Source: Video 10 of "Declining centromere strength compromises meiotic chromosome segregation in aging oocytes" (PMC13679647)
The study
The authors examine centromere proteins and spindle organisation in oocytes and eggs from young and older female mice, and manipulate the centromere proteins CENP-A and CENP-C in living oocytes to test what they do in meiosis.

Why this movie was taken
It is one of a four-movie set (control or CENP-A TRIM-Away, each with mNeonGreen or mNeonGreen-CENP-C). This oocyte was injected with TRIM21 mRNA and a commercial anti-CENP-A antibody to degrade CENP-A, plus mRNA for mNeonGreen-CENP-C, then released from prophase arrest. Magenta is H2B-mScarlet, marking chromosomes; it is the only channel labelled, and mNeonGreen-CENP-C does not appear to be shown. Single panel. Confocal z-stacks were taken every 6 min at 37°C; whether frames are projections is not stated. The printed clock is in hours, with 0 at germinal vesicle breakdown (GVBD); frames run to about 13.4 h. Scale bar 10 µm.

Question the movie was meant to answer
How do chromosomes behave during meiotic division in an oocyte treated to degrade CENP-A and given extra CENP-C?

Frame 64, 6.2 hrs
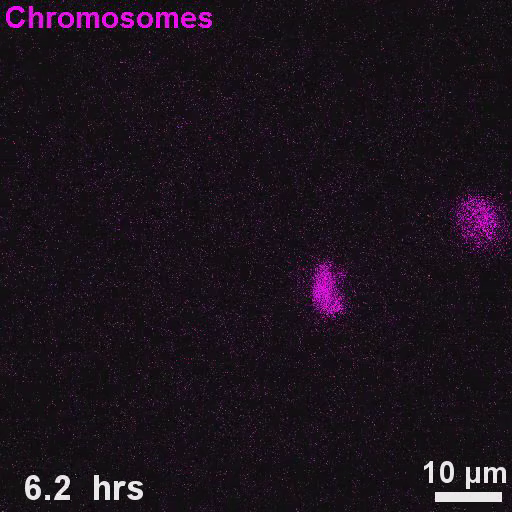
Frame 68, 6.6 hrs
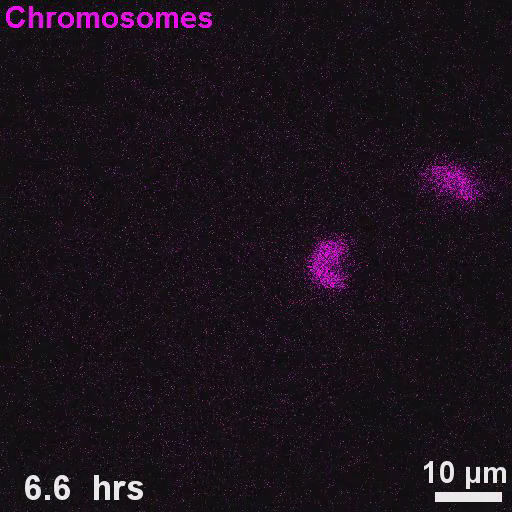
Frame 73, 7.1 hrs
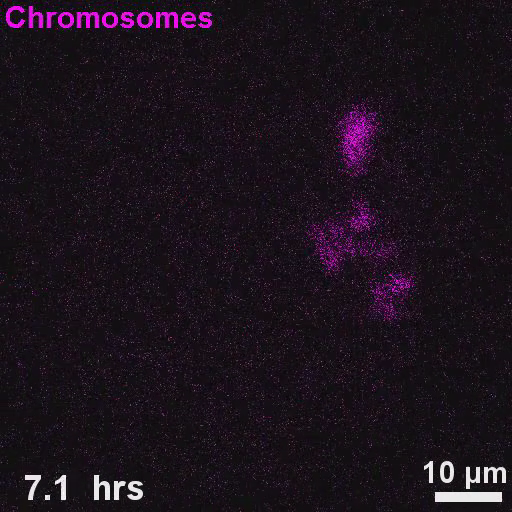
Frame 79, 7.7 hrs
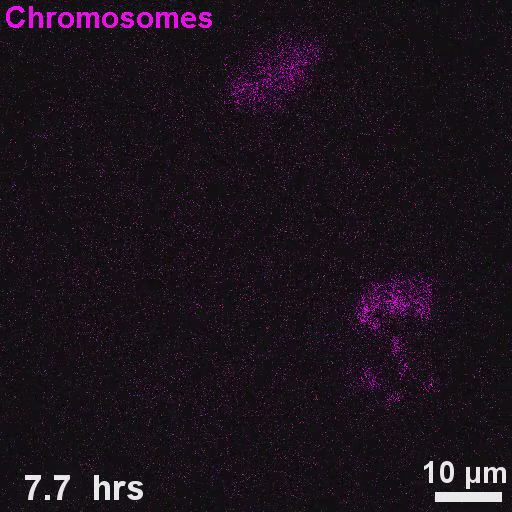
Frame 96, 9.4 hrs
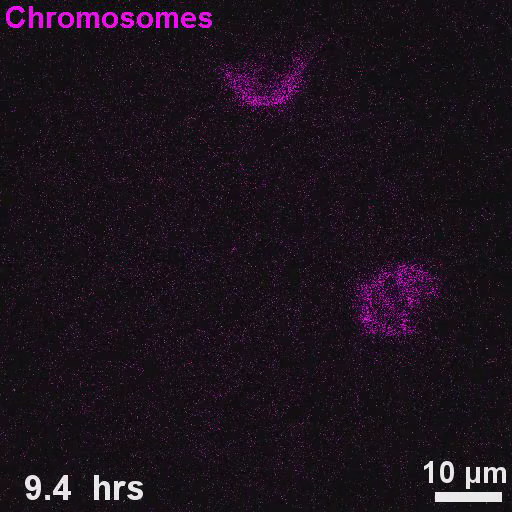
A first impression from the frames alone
Two small chromatin bodies sit almost symmetrically on opposite sides of the plate. Seen: a body appears on the partner-set side at 8.0 h, and from 8.3 to 8.7 h one body lies about 13 µm to each side of the band. The notes put each at about 60-80% of an average egg chromosome's H2B signal. Known: a prematurely separated sister pair can send single chromatids toward opposite poles, and loss of centromeric cohesion is a major source of egg aneuploidy. Inference: the mirror-image positions raise the possibility that the bodies are two sisters of one chromosome. Two unrelated, poorly attached chromosomes, one near each pole, are equally open, and the signal is somewhat higher than a single average chromatid should give. Their fates differ: the partner-side body is gone by 8.8 h, while chromatin on the other side stays until 9.3 h.

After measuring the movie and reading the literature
Two stray egg chromosomes on opposite sides
In one mouse egg treated to degrade a centromere protein, two small chromatin bodies sit about 13 micrometres to each side of the main chromosomes for about half an hour; they are more likely two late-aligning whole chromosomes than a split pair of sisters, but nothing in the movie counts their chromatids.

What cannot be tested comes first: this movie has no centromere or spindle channel, and z-stacks are not supplied, so the number of chromatids in each body was not measured.

The observation holds in this one cell. After the first division the egg's chromosomes spread and then gather slowly. At least one detached body is present in 20 of 61 egg-only frames, and bodies on both sides in 5 of 61, all consecutive, at 8.26-8.65 h. Then the upper body is 12.6-13.6 um and the lower 11.2-13.4 um from the band's centre, both clearly above noise. The mirror image is loose, with an error of about 5 um.

The sister idea is not supported, though not excluded. The upper body was 9.9 um out by 7.86 h, while chromatin at the lower position was already on the opposite face and moved out about 24 min later. Crowding before 8.3 h prevents a firm track. Brightness is mixed. By one identical function the two read 0.53 and 0.56 of an average egg chromosome and isolated whole bivalents 0.46, so values near one half do not mean single chromatids. But other detached bodies of this egg read 0.69, and the two bodies match each other; both facts favour chromatids.

Two late-aligning whole chromosomes remain the simplest reading. Four or five others had waited 12-15 um out on the lower side at 7.2-7.7 h. In the one CENP-A-degraded movie with visible microtubules, v4, chromosomes lie in both outer ends of the egg spindle in 38 of 44 elongated-spindle frames (31 of 37 without merged spindles). The same count in control v3 gives 2 of 62, at least one a segmentation error, though any-end hits were 22 of 62. Detached bodies, egg and partner sets pooled, appear in 2 of 2 other CENP-A-degraded movies and in 0 of 3 controls by counts or by eye. The cause is not tested by these single movies.

The paper scores alignment in meiosis I and finds REC8 unchanged in metaphase I spreads; I found no meiosis II alignment measure, and figure images could not be opened. The nearest opened paper, PMC6680117, shows chromosomes up to 15 um out, near the pole, in normal prometaphase II, with congression in about 70 min. What is left as new is small: in one CENP-A-degraded, CENP-C-supplied egg such excursions last about 2.4 h. Counting centromere foci per body would settle the sister question.

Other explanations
Separated sisters of one chromosome (about 12%). For: matched brightness, values near 0.5, dimmer than other detached bodies. Against: opposite faces when first resolved, outward moves about 24 min apart, different fates, bivalents equally dim. REC8 is unchanged in the paper, but in metaphase I spreads only. Single chromatids were not delayed near the pole in prometaphase II in PMC11442388, but could oscillate between poles in metaphase II, so this is weak.
Two unrelated single chromatids, or one chromatid and one dyad (about 11%): not excluded without centromere counts.
Noise, debris or display artefact (about 2%): against, 22 detections above the empty-field maximum.

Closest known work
Nearest, PMC6680117 (opened in passages): normal mouse prometaphase II, 6 tracked oocytes; most chromosomes move 6-7 um and a few up to 15 um, near the pole; syntelic chromosomes lie near poles; congression takes 70 +/- 20 min. Same: position and kind of excursion. Differs: unperturbed oocytes. Left as new: in this one CENP-A-degraded, CENP-C-supplied egg, pole-side bodies persist to about 2.4 h after individualisation (frame 70 to frame 95).
PMC11442388 (opened in passages): single chromatids and misaligned chromosomes in live MII oocytes. Same: misaligned objects in MII. Differs: Sycp3 KO, with Aurora B/C or haspin inhibitors.
PMC5454377 (opened in passages): premature sister separation in aged MII eggs. Differs: fixed, scored by in-situ spreads.
PMC13679647 (source, opened in passages): same perturbation, meiosis I readouts.
Four abstract-level searches found no paper on CENP-A TRIM-Away and meiosis II congression; a short search, not proof of absence.

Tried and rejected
Brightness as a chromatid count: not decisive. Bivalents read 0.46, which argues against chromatids; other detached bodies read 0.69, which argues the other way.
Mirror symmetry as evidence of sisterhood: rejected, error about 5 um, and two poles alone give opposite sides.
Automated detached-body count in v3 (28/70): false positives on the tail of the partner set; images show an aligned plate. The spindle-end count in v3 also gives 2/62 both-ends and 22/62 any-end hits; one of the two is a mis-segmented spindle (46 um), and the others were not inspected singly.
First count in the main movie (28/61) included partner-set pieces; replaced by the egg-only count of 20/61.
Isolation photometry in v9: 5 faint detections, not used.

